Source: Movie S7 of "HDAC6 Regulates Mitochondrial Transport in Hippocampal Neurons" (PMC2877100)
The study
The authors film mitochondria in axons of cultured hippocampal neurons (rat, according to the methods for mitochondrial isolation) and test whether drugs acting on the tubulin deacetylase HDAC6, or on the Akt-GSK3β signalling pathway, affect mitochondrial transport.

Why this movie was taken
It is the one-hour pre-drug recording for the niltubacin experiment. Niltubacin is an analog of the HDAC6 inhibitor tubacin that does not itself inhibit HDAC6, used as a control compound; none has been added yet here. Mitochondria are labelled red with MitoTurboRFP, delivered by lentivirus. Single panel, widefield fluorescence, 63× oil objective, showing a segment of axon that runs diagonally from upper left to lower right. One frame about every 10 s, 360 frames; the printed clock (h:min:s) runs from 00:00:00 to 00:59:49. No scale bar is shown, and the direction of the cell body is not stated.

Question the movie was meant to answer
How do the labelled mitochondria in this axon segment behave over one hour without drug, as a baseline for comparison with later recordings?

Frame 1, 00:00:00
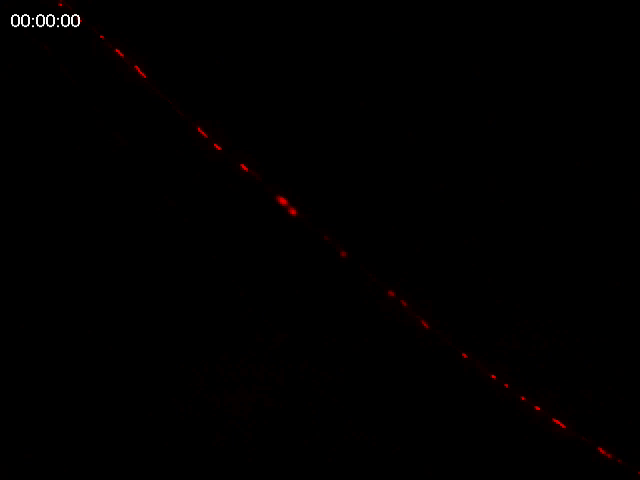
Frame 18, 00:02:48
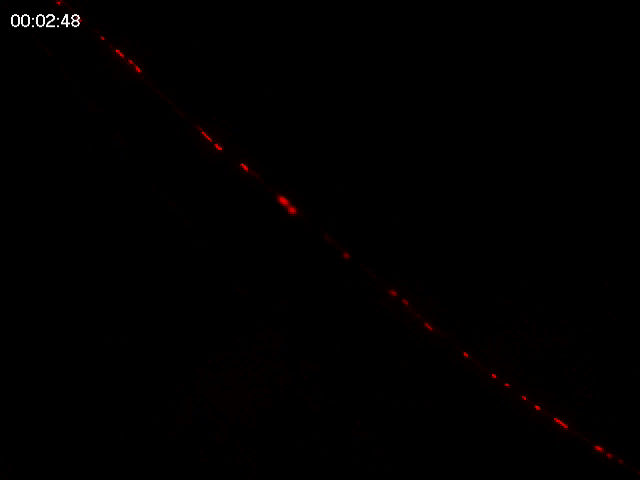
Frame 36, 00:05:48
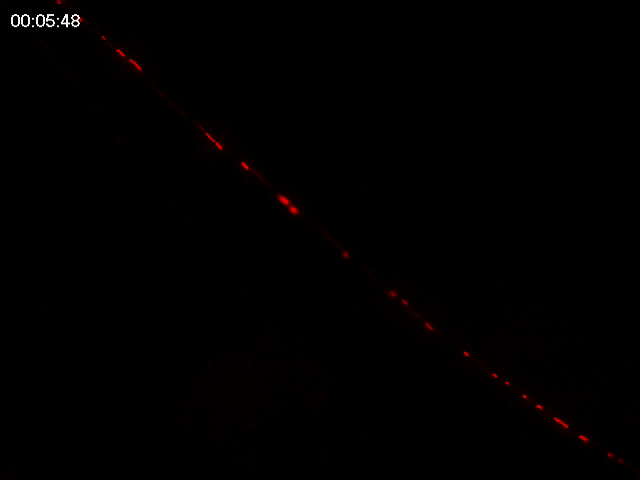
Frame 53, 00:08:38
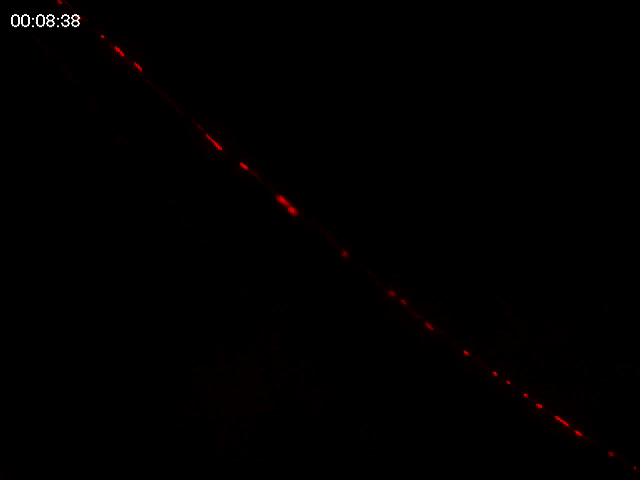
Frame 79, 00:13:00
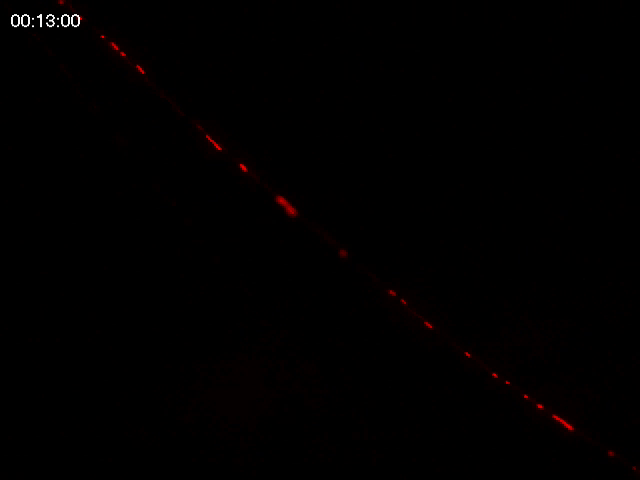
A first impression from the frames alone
A pair joined for about forty minutes comes apart near its original junction. Seen: the rod and its smaller lower partner meet by about 5:18 and creep together as one continuous rod. By about 46:19 the lower third separates. The long piece and the released piece have roughly the same lengths as the original rod and partner, so the break lies close to the old junction. Inference: the partners may have been tightly coupled end to end, or linked by a persistent weak neck, without becoming a fully remodelled single organelle. That would make continuous outline and shared motion poor evidence of fusion. It contrasts with the lower-end rod, whose break seemed to lie away from its junction.

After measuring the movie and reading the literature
Joined axon mitochondria share label before splitting again
In one pair of axonal mitochondria, the two joined end to end, kept their different brightness for about ten minutes, then evened out while the rod moved, and split about half an hour later close to the old junction, so this pair most likely truly merged rather than only stuck together.

What cannot be tested here comes first: a single-colour movie cannot show matrix exchange directly, and the main claim rests on one pair.

The first reader saw two mitochondria meet, travel as one rod for about forty minutes and part near their junction, and suggested they had been coupled without becoming one organelle. The observation holds; the interpretation does not.

In a curved kymograph the gap fills over frames 32-37, and one rod of about 21 px persists until a dip deepens over frames 274-278. The pieces, about 14.5 and 7.6 px, resemble the parents, 13.2 and 9.2 px. The break lies 14-15 px from the top end; the junction lay at 12-12.5 px.

The evidence against simple coupling is brightness. The lower partner was about 1.4 times brighter per length before contact, and the step survived joining: 1.45-1.50 throughout frames 37-97, about ten minutes. As the rod then advanced about 6 px, the ratio fell to 1.28, 1.14 and 0.93 and stayed near 1 until the break. The upper half brightened, the lower dimmed, and length and total held. After separation the upper piece carried 24% more label than before and the lower 22% less. Four usable control objects changed by at most 0.14 in the same ratio over the same frames, against 0.46 here.

Label passing between partners implies, by inference, a continuous interior by about frame 106. I favour fusion followed by fission (about 75%). The first reader's idea could describe the first ten minutes, though a fatter lower half that later thinned would do as well.

Three results weaken this. A shallow dip (0.90-0.95 of its flanks) appears near the old junction in frames 226-273, absent in frames 106-195; it barely exceeds variation elsewhere but fits a residual weak point. The second measured join in this movie levelled quickly, together with a focus change, so the lag was seen in 1 of 2. One control's ratio drifted widely later. Events in S8 and S9 were not measured.

The source paper plots this axon in Fig. 1C, where the released branch is visible; the passages read discuss transport only. The sequence is known: in rat hippocampal axons a mitochondrion fused, moved a little, equilibrated its redox state and divided again (PMC10175236), and Drosophila axons show combined fusion-fission (PMC4705540). Contiguous mitochondria can also lack matrix exchange (PMC3981180), but this rod fits that only in its first ten minutes. What remains is one lag between a continuous outline and level label, cause unknown.

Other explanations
1. Tight end-to-end coupling with no content exchange (the first reader's reading): about 10%. Fits frames 37-97, when the step persisted, and the shallow late dip near the junction. Fails after about frame 106, when the step vanishes and the upper piece ends with 24% more label, the lower with 22% less. The first reader's own refutation test (integrated label differing clearly from the parents) is met.
2. Fusion through a narrow neck that slowed exchange and remained a weak point: a version of the best explanation, about 25% within it. The late dip (0.90-0.95) favours it; the absence of a dip in frames 106-195 speaks against a visible lasting neck. An unresolved one cannot be excluded.
3. Early matrix equilibration, the step being a fatter lower half that later thinned: also a version of fusion, about 30% within it. Widths (about 1.6 against 1.7 px rms) cannot decide. It still needs continuity, since the upper half gained label.
4. Focus or position-dependent brightness: about 10%. Focus jumps are present, and one control's ratio drifted from 0.92 to 1.21. But the target's change is larger than in any usable control over the same frames, the halves moved in opposite directions with constant total, and the upper rod was dim at two different positions.
5. Display or compression artefact: about 5%. The step disappears under three pixel exponents.

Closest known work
Nearest: PMC10175236 (opened at passages), rat hippocampal axons: a mitochondrion fuses with a stationary one, the fused body moves a small distance, the redox ratio equilibrates, and it divides again. Same order of events in the same cell type. What is left: here the label step lasts about ten minutes after the outlines join (1 pair); no such lag was mentioned in the passages read.
PMC4705540 (opened): Drosophila axons; fusion, fission and combined fusion-fission called from size changes, checked by photobleaching recovery.
PMC4798454 (opened): abstract; fission typically follows fusion; in cortical neurons one contact in 14 gives fusion.
PMC3981180 (opened): contiguous mitochondria couple electrically without matrix protein exchange; closest to the first reader's idea, but here label redistributes. It cites Liu et al 2009 kiss-and-run as exchanging soluble matrix protein.
PMC3359327 (opened): fusion-then-fission pairs in HeLa and MEF cells.
PMC9725753 (listing only): fission and fusion share ER-marked nodes.

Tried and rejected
A whole-axon path fit failed, and one background choice crossed the rod and was replaced. Widths could not separate thickness from concentration. The released fragment's share alone does not discriminate: an unmixed pair cut about 2.5 px lower would give about 0.34, close to the 0.358 seen. My earlier statement that no dip appears at the old junction through frame 274 was wrong and is corrected: a shallow one appears in frames 226-273. The lower-end join is weak support: its right/left ratio went from 1.24 to 0.96 between frames 83 and 85 while its total fell in the same steps, which looks like a focus change. Its later gap lies 10-11.5 px from the left end against 17 px for its join, so that rod did break away from its junction, as the first reader said. S8 and S9 events were seen but not measured; S1 and S10 had overview kymographs only.

